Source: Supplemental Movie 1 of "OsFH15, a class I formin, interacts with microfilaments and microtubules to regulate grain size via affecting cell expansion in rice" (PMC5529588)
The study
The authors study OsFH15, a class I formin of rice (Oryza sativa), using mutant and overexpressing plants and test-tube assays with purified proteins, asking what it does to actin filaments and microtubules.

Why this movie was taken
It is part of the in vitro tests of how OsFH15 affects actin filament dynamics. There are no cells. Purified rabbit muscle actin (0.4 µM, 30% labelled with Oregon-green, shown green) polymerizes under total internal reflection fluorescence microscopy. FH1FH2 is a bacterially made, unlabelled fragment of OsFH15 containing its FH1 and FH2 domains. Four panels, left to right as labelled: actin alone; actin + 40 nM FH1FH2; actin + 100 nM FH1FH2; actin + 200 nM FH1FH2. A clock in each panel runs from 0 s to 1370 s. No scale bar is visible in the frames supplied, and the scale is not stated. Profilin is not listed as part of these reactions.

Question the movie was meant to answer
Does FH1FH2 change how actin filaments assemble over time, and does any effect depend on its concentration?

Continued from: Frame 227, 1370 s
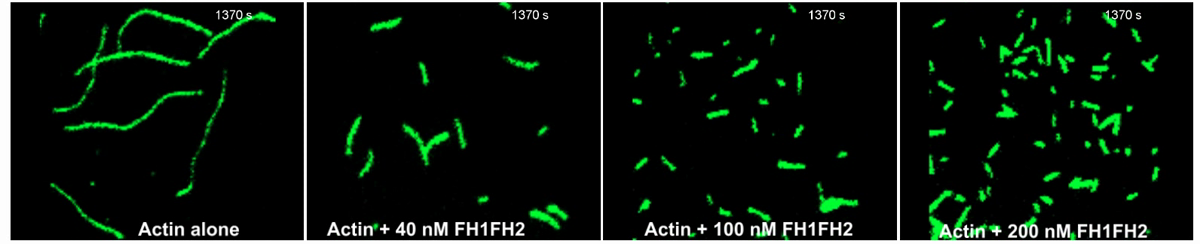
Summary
Actin at 0.4 µM nucleates slowly, then elongates mainly at barbed ends. All four reactions start nearly empty at 0 s. Actin alone makes a few nuclei, the first visible by 80 s. By 760 s four filaments have each grown from one end, and the S-shaped one keeps an almost constant speed to about 1340 s, so polymerizable monomer persists. Others settle from solution already long, at about 890 and 1160 s, and then extend at their lower ends.

With FH1FH2, actin becomes short rods. At 200 nM their number climbs from about 330 s, reaches about forty by 570-760 s and 55-60 from 1120 s on, and they barely lengthen. At 100 nM a smaller rise reaches about a dozen by 570 s and thirty by the end. At 40 nM few rods appear, but some elongate in bursts near the control speed, with pauses, while neighbours hardly change. Rods swing, land, leave and touch within 10 s, too fast for subunit addition. The FH2 domain probably stabilizes nuclei and caps barbed ends reversibly.

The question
Yes in outline. FH1FH2 changes assembly, and the effect depends on dose. Visible number is modest at 40 nM, higher at 100 nM and highest at 200 nM, consistent with nucleation, though up to 230 s no reaction clearly exceeded actin alone. Length is graded too: at the end a typical 40 nM rod is roughly twice as long as those at 100 or 200 nM, and all are far shorter than filaments in actin alone. Capped or slowed barbed ends explain this best. Depletion is a weaker explanation: growing and stalled ends share one solution at 40 nM, and total visible filament length at 200 nM ends close to that in actin alone. Unseen polymer, landing and loss at the glass and one field per condition keep the mechanism unproven. Another rice formin, OsFH3, also nucleates, caps barbed ends and inhibits elongation without profilin (PMC8706662).

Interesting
First, ends stop and restart. At 40 nM one arm of the Y grows until about 1170 s, pauses to about 1290 s, then resumes, and the rod above it starts only after about 1230 s; a few 100 nM rods also grow and stop. FH1FH2 may leave and rebind barbed ends, as mammalian formins are known to dissociate (PMC5969902). Fairly sure of the pauses, less of the cause, since surface attachment could also block an end; test with labelled FH1FH2 on seeded filaments across doses.

Second, filaments reach the glass preassembled: long in actin alone (1160 s), short at 40 nM (1310 s). Lengths in solution may therefore differ in the same way. Landing is near certain, but the comparison rests on few events; test by stabilizing samples with phalloidin at set times and measuring lengths.

Third, the Y at 40 nM lasts from about 1050 to 1370 s, and 200 nM clusters regather at the same sites. FH1FH2 might weakly bind filament sides, or tethered neighbours might simply collide. In a companion movie with more actin (0.7 µM), filaments with FH1FH2 grow long and gather into thick cables, so side binding is plausible. Unsure here; test with two-colour preformed filaments and low-speed cosedimentation, varying tether density.

